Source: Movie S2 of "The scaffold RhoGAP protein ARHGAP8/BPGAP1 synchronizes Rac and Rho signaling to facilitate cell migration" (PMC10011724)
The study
The authors study BPGAP1 (ARHGAP8), a multidomain protein that acts on the small GTPase RhoA and binds Rac1, and ask what it does in the shape, spreading and movement of human breast cancer cells. MCF7 cells express it at a high level.

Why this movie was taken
It is the knockdown half of a pair; Movie S1 shows cells with the control vector. MCF7 cells were transiently transfected with a short hairpin RNA against BPGAP1, then seeded on collagen-coated dishes and filmed as they settled. Single panel, greyscale transmitted light (looks like phase contrast), no fluorescent marker shown. Because transfection was transient, individual cells in view may differ in knockdown; the movie does not mark which cells carry the hairpin. The printed clock runs from 5 to 50 min over 10 frames, so about 5 min apart; what time zero refers to is not stated. Scale bar 50 µm. Identification rests on caption and file order; the frames carry no condition label.

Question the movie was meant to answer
How do the outline and position of BPGAP1-knockdown cells change over time on collagen?

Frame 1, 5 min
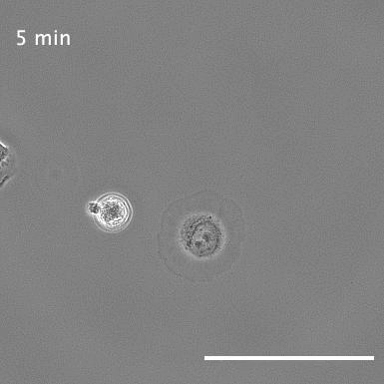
These are MCF7 breast cancer cells settling on collagen, where integrins grip the matrix and signal to the actin cortex. In spreading cells generally, Rac1 drives branched actin that pushes out a thin lamella, while RhoA drives myosin II contraction that pulls the edge in and, when uneven around the cell, helps set a front and a rear. BPGAP1, a RhoGAP that also binds Rac1, could link these two arms; the knockdown tests what happens to outline and position when it is depleted.

The central cell has already attached and spread evenly: a very thin, nearly circular lamella, about 25 µm across, surrounds a thicker body of about 12 µm holding the nucleus, its dark nucleoli and crowded granules. Its smooth rim shows no obvious front or tail, so protrusion has probably been similar in all directions. Its neighbour remains a highly refractile sphere of about 11 µm with no visible lamella, so it has barely spread; the small knob on its side may be a bleb or attached debris. A third cell only enters the field at the edge.

The two cells may differ in knockdown, attachment time or health. One frame cannot tell whether the central cell is still expanding, holding or retracting.

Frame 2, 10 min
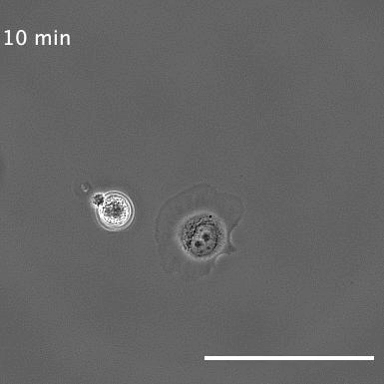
The central cell has broken its symmetry: its edge has collapsed on the side away from the round neighbour, while the opposite lamella persists. About 4-5 µm of lamella has gone there within 5 min, bringing the rim close to the cell body. Two inward-curving arcs flank a small pointed remnant, the shape expected when cortical tension pulls membrane inward between sites still gripping collagen. Local RhoA-driven myosin contraction is a likely cause, and loss of a RhoGAP could favour it, but failed adhesion or withdrawn Rac1-driven protrusion would look similar.

The far lamella has advanced only slightly, perhaps 1-2 µm, so protrusion there continues weakly at most. The nucleus and its nucleoli have barely moved: the cell has gained a possible rear without yet translocating.

The refractile neighbour remains rounded and unspread. Its knob has shifted around its side, still compatible with a bleb or debris. The third cell is no longer visible at the field edge, having retracted or moved out of view.

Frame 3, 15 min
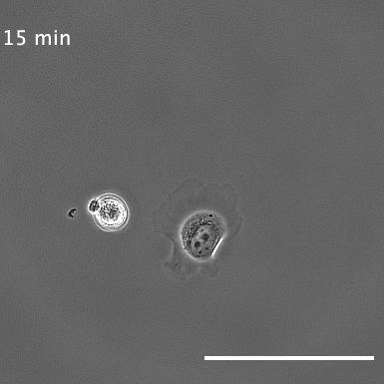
The central cell is now pulling in its edge at more than one place, so the single rear suggested at 10 min has not yet settled into a front–rear axis. The first collapse is complete: the pointed remnant has come in about 4–5 µm, presumably after its last collagen grip released, leaving a straight, steep edge about 8 µm long against the cell body. That straightness suggests tension, perhaps an actomyosin cable strung between the remaining lamellae.

A second inward curve has opened on the lower side facing the neighbour, where about 4–5 µm of lamella has gone, and the lower lamella is now notched into lobes. Meanwhile the upper lamella has advanced by only 1–1.5 µm and become scalloped. Patchy contraction or uneven adhesion would both give this pattern. BPGAP1 loss is not needed to explain it: vector-control MCF7 cells in the companion movie also have inward-curved edges between adhering protrusions.

The nucleoli have hardly moved, so the cell is reshaping without translocating. The round neighbour has shifted about 1 µm but still shows no lamella, so rocking or drift is more likely than crawling.

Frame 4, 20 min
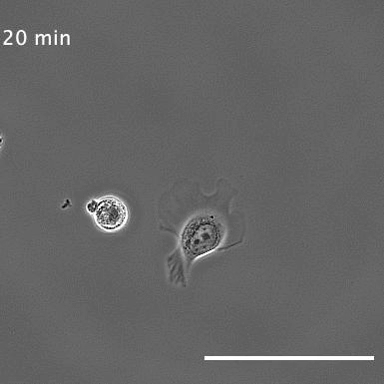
The central cell is now contracting against a few surviving grips, which pulls its body into a teardrop. Of the two lower lobes, the one nearer the first collapse has withdrawn. The other persists as a ribbed fan about 10 µm long, joined to the body by a tapered neck. Its ribs probably reflect actin bundles or membrane folds as the sheet bunches up while still held to collagen. The tense edge has lengthened to about 10–11 µm, and dark strands ending at the lamella's two lower corners look like folded or bundled margins under load.

The upper lamella is failing too: a rounded notch about 4–5 µm deep has opened in it, and its flank toward the neighbour has withdrawn about 2 µm. Retraction now slightly outweighs protrusion, but the spread area has fallen only from about 550 µm² at 5 min to about 490 µm². The cell is therefore mainly redistributing its sheet rather than rounding up, which makes general ill health less likely. Local myosin contraction against uneven adhesion would do this; nothing here shows whether RhoA activity is raised, and vector-control cells in the companion movie also carry ribbed fans between concave edges. The nucleoli have moved less than 1 µm, so the cell is still not translocating.

The round neighbour looks less refractile but has no lamella; a focus shift could explain that. A cell has reappeared at the field edge.

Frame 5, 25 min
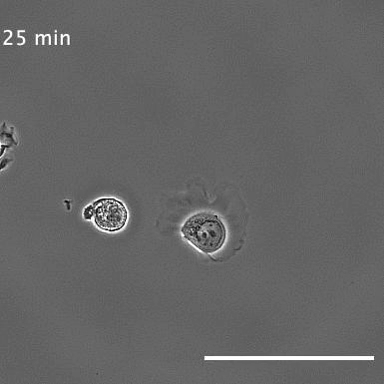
The central cell has lost the grip that was stretching it, and its body has recoiled. The ribbed fan and tapered neck are gone, at least 10 µm withdrawn within 5 min with no visible remnant, so the last adhesions there probably gave way under actomyosin tension. The nucleoli have shifted about 2–3 µm away from the lost fan, the first clear displacement of the nucleus; that fits elastic recoil as well as a first step of migration.

The cell has also re-extended thin lamella where it first collapsed, advancing about 4 µm, so the dominance of retraction noted at 20 min was not lasting. The straight, tense edge, still about 9 µm long, has swung round to the side the fan left, with granules gathered at its corner. Contraction and protrusion are thus trading places, perhaps reflecting poorly coordinated RhoA and Rac1. The upper lamella remains notched and wrinkled.

The neighbour is still unspread, while ragged processes now reach in at the field edge.

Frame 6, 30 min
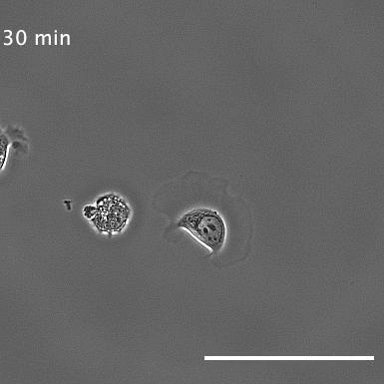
The central cell is settling into a front-rear shape, with protrusion and contraction now sorted to opposite sides. The lamella has spread into a broad, smoother fan, advancing about 1.5-2 µm along most of its rim, and the upper notch has largely filled in. Renewed Rac1-driven branched actin with better adhesion would explain this. Opposite, the tense edge has lengthened to about 11-12 µm and bowed inward, drawing the body into a half-moon between two pointed corners. That is the shape expected of an actomyosin-loaded rear still pinned at its ends.

The nucleoli have moved another 1.5 µm or so toward the fan, possibly early translocation, although the pinned corners have hardly moved. This weakens the 25 min suggestion of poorly coordinated RhoA and Rac1: the cell can evidently polarise, whatever its knockdown level.

The neighbour has become angular, slightly wider and less haloed, with a tiny spike, so it may be starting to flatten and grip. The third cell shows a ruffled lamella.

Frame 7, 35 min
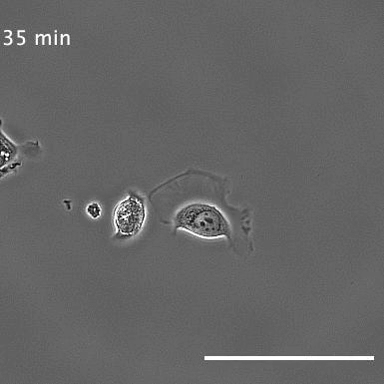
The central cell's front-rear axis is turning rather than holding. One pinned corner of its rear has moved about 6 µm, swinging the tense edge around and lengthening it to about 15 µm. That edge now bulges slightly outward, so contraction there may have eased, or the body may be pressing against it. The nucleoli have moved about 2 µm, following the body's rotation. The upper lamella has scarcely advanced, but its margin is sharper and straight between corners, as if thickened or under tension. The flank away from the neighbour has become notched and folded, and the lowest lamella has withdrawn. So polarity remains unstable, as patchy RhoA–myosin contraction or weak adhesion could produce.

The neighbour has shifted about 5–6 µm toward this cell, leaving its knob behind, so the knob was attached debris or a shed fragment. It is now oval with short tapered ends, probably gripping collagen, and nearly touches the lamella; contact is unresolved. The third cell has extended about 4 µm farther into view.

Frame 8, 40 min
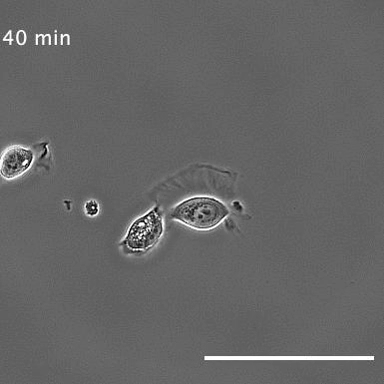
The central cell is now pulled into a lens-shaped body between two tapered ends, with one dominant lamella above it, so its front–rear axis has firmed up again. The notched flank away from the neighbour has collapsed, leaving two dense clumps and a thin strand near that tip; these are probably bunched membrane and retraction fibres still held to collagen. With that flank gone, the cell's spread area has dropped to about 330 µm², roughly a third less than at 30 min. The upper lamella has meanwhile advanced about 1.5–3 µm and become radially ribbed, consistent with protrusion under tension. The nucleoli and the rear margin have both moved about 2.5 µm toward this fan, better evidence of translocation than before, though recoil may contribute.

The neighbour has moved another 6–7 µm, now past the central cell's lower side, and is a spindle about 15 µm long. Its tip meets the lamella margin, but adhesion between them is unproven. The third cell's body has advanced about 4–5 µm and become more compact behind a folded ruffle. The three cells thus move with quite different shapes, the central one behind a single broad sheet and the neighbour with little lamella, so they do not share one obvious high-contractility form.

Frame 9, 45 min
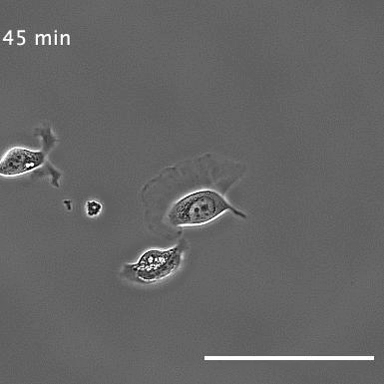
The central cell has put out a broad new lamella, opposite a single tail, so it now has the shape of a migrating cell. Its sheet has advanced about 3 µm along the top and wrapped around the end facing the neighbour, reaching about 7–8 µm beyond the body there, and the spread area has recovered to nearly 490 µm². The ribs have faded, suggesting Rac1-driven actin is now filling a less strained sheet. The clumps at the opposite tip have been replaced by one dark process about 6 µm long, probably a gathered, still-adherent tail. The nucleoli have moved about 2 µm the same way as the body tilted, so the nucleus is following the front, a little behind it.

The neighbour has moved about 10 µm away, but its trailing end lamella still reaches the margin of the central lamella, where a small dark knob and fine strand lie between them. It has flattened into a spindle about 20 µm long, with thin lamellae at both ends and a concave, tense-looking side between them. A lingering attachment being stretched would look like this; repulsion after contact is possible, but unproven. The third cell's ruffle has split into two lobes, so its leading edge is divided.

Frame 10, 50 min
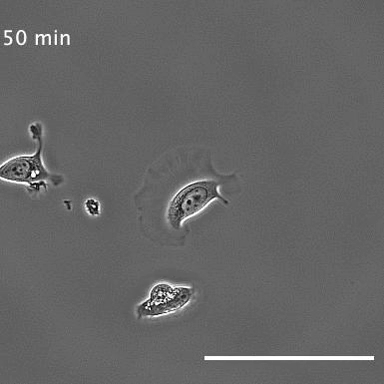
The central cell is now crawling: its front, nucleus and rear have all moved the same way in 5 min. The lamella has advanced about 2 µm along its front and nearly 3 µm around its lower end, the nucleoli have followed by about 3.5 µm, and the tail tip has come in about 6 µm and shortened, so its adhesion probably slipped or released. The rear margin has bowed inward, making the body a crescent, as expected of Rac1-driven protrusion ahead of actomyosin contraction. A scalloped notch in the upper flank shows that local collapse continues.

The neighbour has moved another 11 µm and is now clear of the central lamella, having lost its thin end lamellae and developed a rounded bulge facing it. Tension release or repulsion could explain this. The third cell's upper lobe has thinned to a knobbed stalk, while its lower lobe has crumpled and a small lamella extends beside it.

Vector-control MCF7 cells in the companion movie also remodel their outlines at every interval, so instability alone is not a sign of BPGAP1 loss. What differs for the central cell is the pattern: one broad, smooth-rimmed sheet and one concave rear, where both main control cells keep several narrow, knobbed or ribbed arms. The third cell, with its stalk and lobes, looks more like control; low knockdown is one possible reason, since the movie does not mark hairpin-bearing cells.

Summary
MCF7 cells spread on collagen by balancing actin-driven protrusion, integrin grip and myosin contraction. Rac1 and RhoA usually set that balance, and BPGAP1 could link them; none of these molecules is visible here. At 5 min the central cell had a nearly circular thin lamella. By 10–20 min it had lost parts of that sheet on several sides, stretching its body against the surviving grips, and by 25 min it had recoiled. Protrusion resumed, giving a fan opposite a taut concave rear at 30 min. That axis turned at 35 min, the far flank collapsed by 40 min, and between 40 and 50 min a broad lamella, nucleus and tail came to advance together. Its spread area stayed near 490–550 µm² at the times traced, apart from a dip to about 330 µm² at 40 min, so it mostly redistributed its sheet. The nucleoli moved about 12 µm net, nearly all after 20 min.

The neighbour stayed rounded until about 30 min, then elongated and travelled roughly 30 µm by 50 min. The third cell came farther into view with changing processes. Uneven contraction against patchy adhesion probably explains much of this, but weak adhesion remains possible, especially for the neighbour.

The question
The central cell changes from a symmetric disc (5 min) to an irregular, partly collapsed outline (15 min), a half-moon (30 min), a lens (40 min) and a crescent with a broad lamella and short tail (50 min). It stays put until 20 min, then moves in the direction of its lamella. The neighbour changes from sphere to spindle and moves farther, mostly between 30 and 50 min.

In Movie S1 the two main vector-control cells look different throughout: each keeps several narrow, knobbed or ribbed arms separated by concave edges, and neither passes through a disc or a single-lamella crescent. Their outlines change just as restlessly, and their nuclei shift at least as far per interval (median about 2.6 and 4.7 µm, if both movies share a scale, against 2.0 µm here). The difference is therefore in how protrusion is divided around the cell, rather than in instability or in this cell's speed. Movie S3 points the same way in another line: MDA-MB-231 cells with mCherry alone go from disc to half-moon to crescent, while those expressing BPGAP1 become multi-armed. Together the movies suggest that BPGAP1 favours several competing protrusions and that less of it leaves one broad front. The evidence is still a few cells: knockdown is unmarked, the control cells are a touching pair that may have been plated longer, and the third cell here looks more like control.

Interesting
First, the single broad front after knockdown could reflect stronger RhoA–ROCK signalling once a RhoGAP is lost. In MDA-MB-231 cells on collagen, ROCK inhibition gave two or three active-Rac1 poles where untreated cells had one [PMC7380942], the direction expected if BPGAP1 normally restrains RhoA. The shape difference is clear in these few cells, the mechanism a guess; counting protrusions in marked knockdown cells, with RhoA and Rac1 sensors and hairpin-resistant BPGAP1 with or without GAP activity, would test it.

Second, the central cell's taut edge swings from the flank away from the neighbour (15 min) to the opposite lower side (25–30 min) and back (50 min) before and during crawling. This could be a roaming zone of RhoA–myosin activity, or simply the order in which adhesions fail. The movement is clear; labelled myosin II and an adhesion marker would separate these.

Third, the neighbour moves about 1.5 µm/min from 30 to 50 min with little lamella. That is fast: one tracking study gives 0.51 µm/min for MDA-MB-231 on collagen [PMC7564475], and MCF7 sheet edges advance only a few µm per hour [PMC4831833]. Stage drift is excluded, because nearby debris stays fixed from 25 min on. It might be contraction-driven, weakly adherent movement, or passive displacement of a loosely held cell; adhesion imaging, flow control and myosin inhibition would separate these.

Fourth, the neighbour's tip meets the central lamella at 40 min and is still joined or very close to it at 45 min; by 50 min it has left, while that lamella extends on the same side. This could be one-sided contact repulsion, but one encounter is weak evidence. Many tracked collisions in marked knockdown and control cells would test it.

